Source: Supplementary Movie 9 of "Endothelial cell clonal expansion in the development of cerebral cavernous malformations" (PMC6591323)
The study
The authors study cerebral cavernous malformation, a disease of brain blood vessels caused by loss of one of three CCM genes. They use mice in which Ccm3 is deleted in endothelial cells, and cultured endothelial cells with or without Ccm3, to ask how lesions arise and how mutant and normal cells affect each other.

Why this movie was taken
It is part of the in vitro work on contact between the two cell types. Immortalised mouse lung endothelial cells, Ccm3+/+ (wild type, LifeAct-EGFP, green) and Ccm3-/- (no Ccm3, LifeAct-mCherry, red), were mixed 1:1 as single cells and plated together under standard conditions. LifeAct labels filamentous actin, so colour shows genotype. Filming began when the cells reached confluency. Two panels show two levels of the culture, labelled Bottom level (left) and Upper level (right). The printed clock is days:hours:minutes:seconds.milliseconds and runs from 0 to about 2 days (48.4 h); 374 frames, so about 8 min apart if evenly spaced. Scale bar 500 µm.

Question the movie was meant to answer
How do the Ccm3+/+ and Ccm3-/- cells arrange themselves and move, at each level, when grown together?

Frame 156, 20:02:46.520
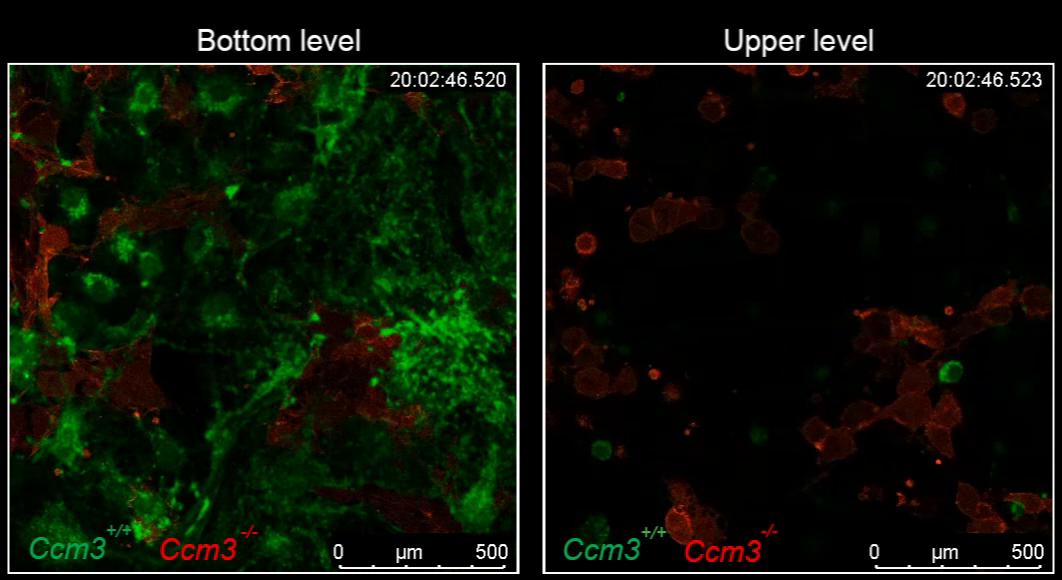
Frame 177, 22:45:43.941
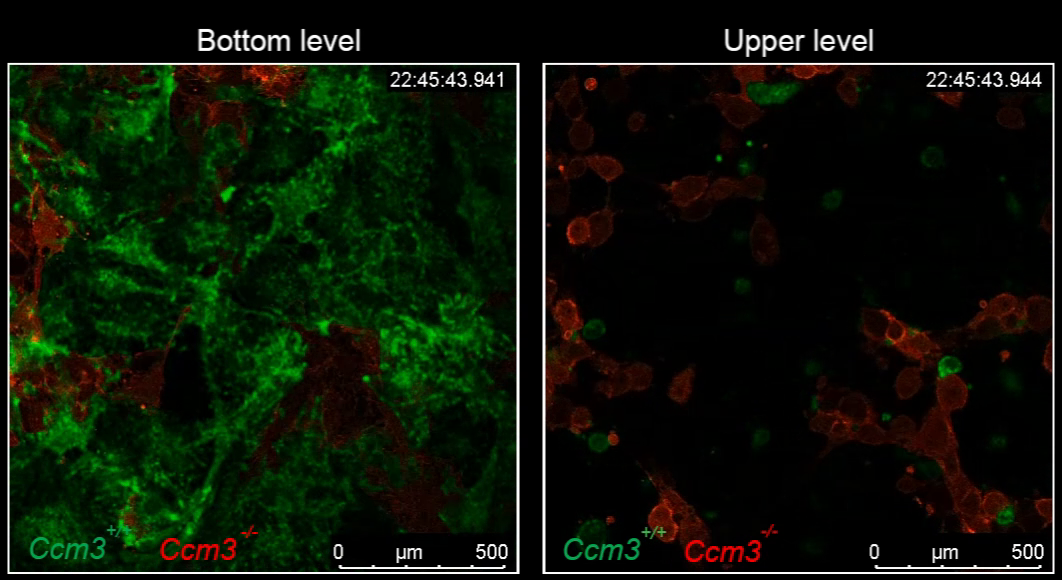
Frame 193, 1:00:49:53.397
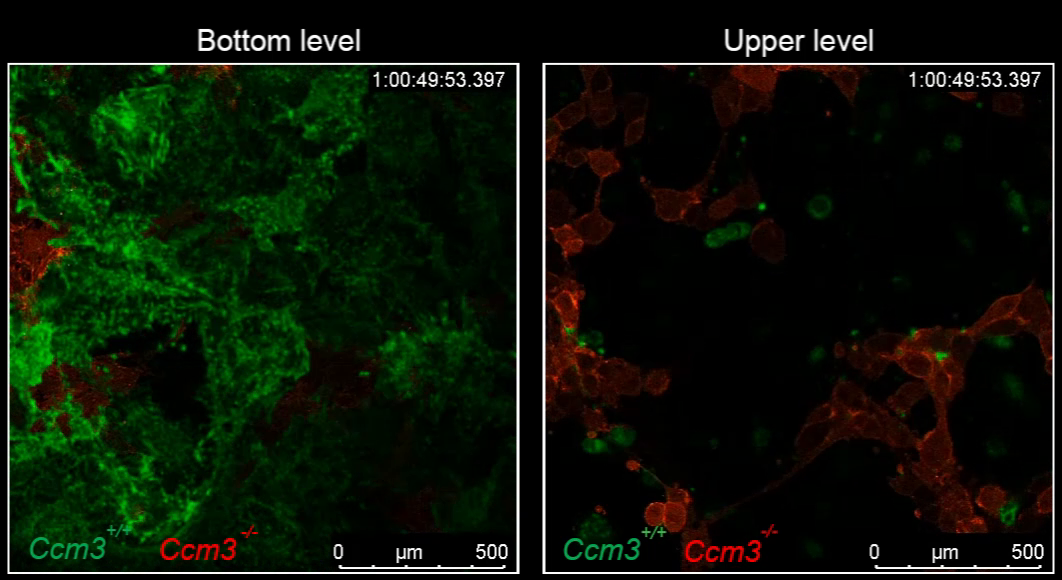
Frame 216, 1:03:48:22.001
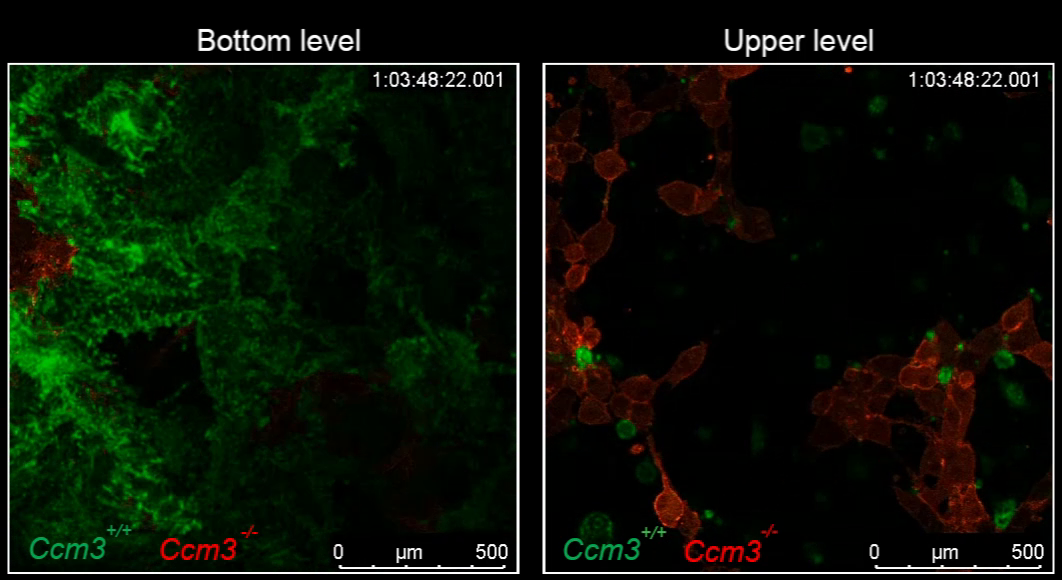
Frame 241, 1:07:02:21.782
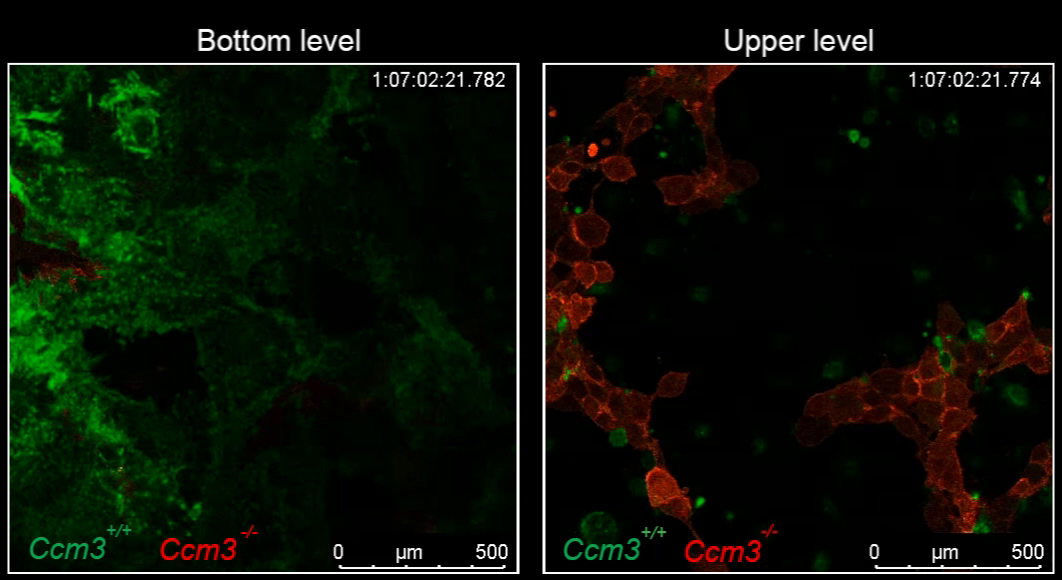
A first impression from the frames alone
A gap in a proliferating wild-type sheet stays open for about 30 h, with a mutant cord tip over or beside one margin. The gap is dark from about 18 h, and dim ground is visible near the site somewhat earlier. It enlarges as mutants withdraw and is not closed by the end, although wild-type cells divide and fill the mutant wedge's track a short distance away. Its upper margin carries regularly spaced actin spikes and puncta and straightens, without an obvious continuous purse-string cable. Comparing the panels by eye, the end of the mutant side chain and its later bridge lie over or along the lower-side margin. Endothelial sheets usually close free space readily. Possible reasons are tension in the sheet, pull from the cord, or substrate altered by the departed mutants. The link to the cord is a guess.

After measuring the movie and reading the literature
A hole stays open as mutant cells leave
In one filmed field of mixed normal and mutant blood-vessel cells, one hole in the normal layer grew to about 0.3 mm across as mutant cells pulled out and was still open when filming ended, while two larger patches left by mutants were fully taken over by normal cells.

What cannot be tested comes first. There is no wild-type-only culture with an equal hole, no dye for unlabelled cells and no force measurement. The cause is therefore open, and everything below concerns one hole in one field.

In this mixed culture Ccm3-null cells leave the dish surface and gather into raised cords while wild-type cells spread beneath. At one site the wild-type layer keeps a hole. It is real: its interior stays near black through every change of focus and brightness with little drift. It is probably bare of cells, because the wild-type cell bodies seen faintly above the rest of the sheet are almost absent there.

It is not one fixed opening. A void traceable from about 8-12 h moves some 200 µm left as a mutant group retreats. At 21-22 h a mutant nearly covers it, then pulls away. Its area grows from 47,000 µm² at 26 h to 78,000 at 37-42 h, ends near 67,000, and it is still open at 48 h. The upper edge straightens without a bright actin rim; its spikes are not measurably regular.

The suggested causes do not gain support. A mutant cord tip does overlap or border the hole in most late frames, but margin near the cord moves no differently from margin farther away in 3 of 3 periods; the data are too few to exclude a pull. Altered ground fits poorly: 2 of 3 vacated mutant patches were taken over completely, and cells push into the hole.

My reading is that the hole inherits the ground of departing mutants while the sheet slows to near the measurement floor. At the paper's lower wild-type rate, 3 µm/h, closure would need 40-52 h and about 21 h remain. Two measurements go against slowness alone: the hole grew until about 37 h, and at 8 µm/h or Movie 10's 11 µm/h it would have closed or nearly so. Tension or edge retraction may add to it; no outward tissue flow was detected.

The paper does not mention the hole, and its day-7 phase-contrast co-culture shows a layer that looks continuous, so such holes are unlikely to be common or permanent. Holes too large for purse-string closure are known over non-adhesive ground, as are holes made by contractile clustering and modelled persistent holes. This is a minor new instance.

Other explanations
(a) Sheet tension or edge retraction holds it open. FOR: growth 57,000 to 78,000 µm² after mutants left the footprint (frames 245-285), straightening edge. AGAINST: no measured outward tissue flow (toward-centre flow 0.1 to -0.3 µm/h, near the floor); no force measure. About 45% as a contributor, overlapping the main reading.

(b) The mutant cord pulls the margin. FOR: margin within 60 µm of the cord recedes more at frames 205-245 (3.9 against 1.2 µm/h), but the 95% interval of the difference includes zero (-0.2 to 5.8), and mutants are then leaving that edge. Later: 1.0 against 1.5 (-5.6 to 4.4) and -1.5 against 1.2 (-5.7 to 0.5). So no detectable relation either way in 3 of 3 periods; too little data to exclude a pull. About 10%.

(c) Substrate altered by departed mutants. AGAINST: of 3 persistently mutant patches, 2 (156,000 and 107,000 µm²) were 0% gap by frames 285-310; the third (73,000) was 30% gap. A mutant re-entered at 21-22 h; green tongues enter at 208-216 and after 352. A purely local patch is not excluded. About 8%.

(d) Unlabelled or dim cells fill it. FOR: the paper's cultures include dim labelling and dim cell-shaped patches occur here; no dye. AGAINST: no cell bodies over it, jagged protrusions, changing outline. About 12%.

(e) Focus, bleaching or display. AGAINST: edges stay sharp through all level changes. Under 3%.

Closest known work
Nearest: PMC4309897 (opened by keyword). Keratinocyte sheets close 100 µm non-adhesive gaps, about 20% of 150 µm ones and no 200 µm ones; 100 µm adhesive gaps close by crawling in 3.6±1.2 h. Same: a large gap without effective purse string stays open. Differs: patterned non-adhesive ground and one cell type; here ground is unpatterned and mutants had stood on it.

PMC10008632 (opened): smooth-muscle sheets open holes while contracting into 3D clusters. Differs: one cell type, fast tearing (~150 µm/h).
PMC13469578 (opened): model of spontaneous persistent holes; long-lived means over about 7 h.
PMC11558136 (opened): mixed MDCK lines sort and clusters detach as spheroids; no lasting hole in passages read.
PMC9166869 (opened): CCM3 knockout/wild-type co-culture; proliferation, no hole in passages read.
PMC4510701 (abstract only): gap geometry and closure.

Left as new: one example in a Ccm3 mosaic endothelial culture, where the hole widens as mutants leave.

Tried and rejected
Regular spike spacing: no excess over interior texture. Sheet flow toward or away from the gap: at noise floor. Cord pull: a first pixel-level comparison suggested a sign change with time; with angular sectors as units no period differs from zero, so that sign change is withdrawn. Mutant ground refractory to wild-type cells: 2 of 3 patches filled. Replicate holes: 4 other dark tracks last to frame 370 but are shallow; 12 of 17 end earlier, some possibly from focus. Literature searches 24, 25, 26, 31, 32, 33 and 37 found no CCM report of such a hole.

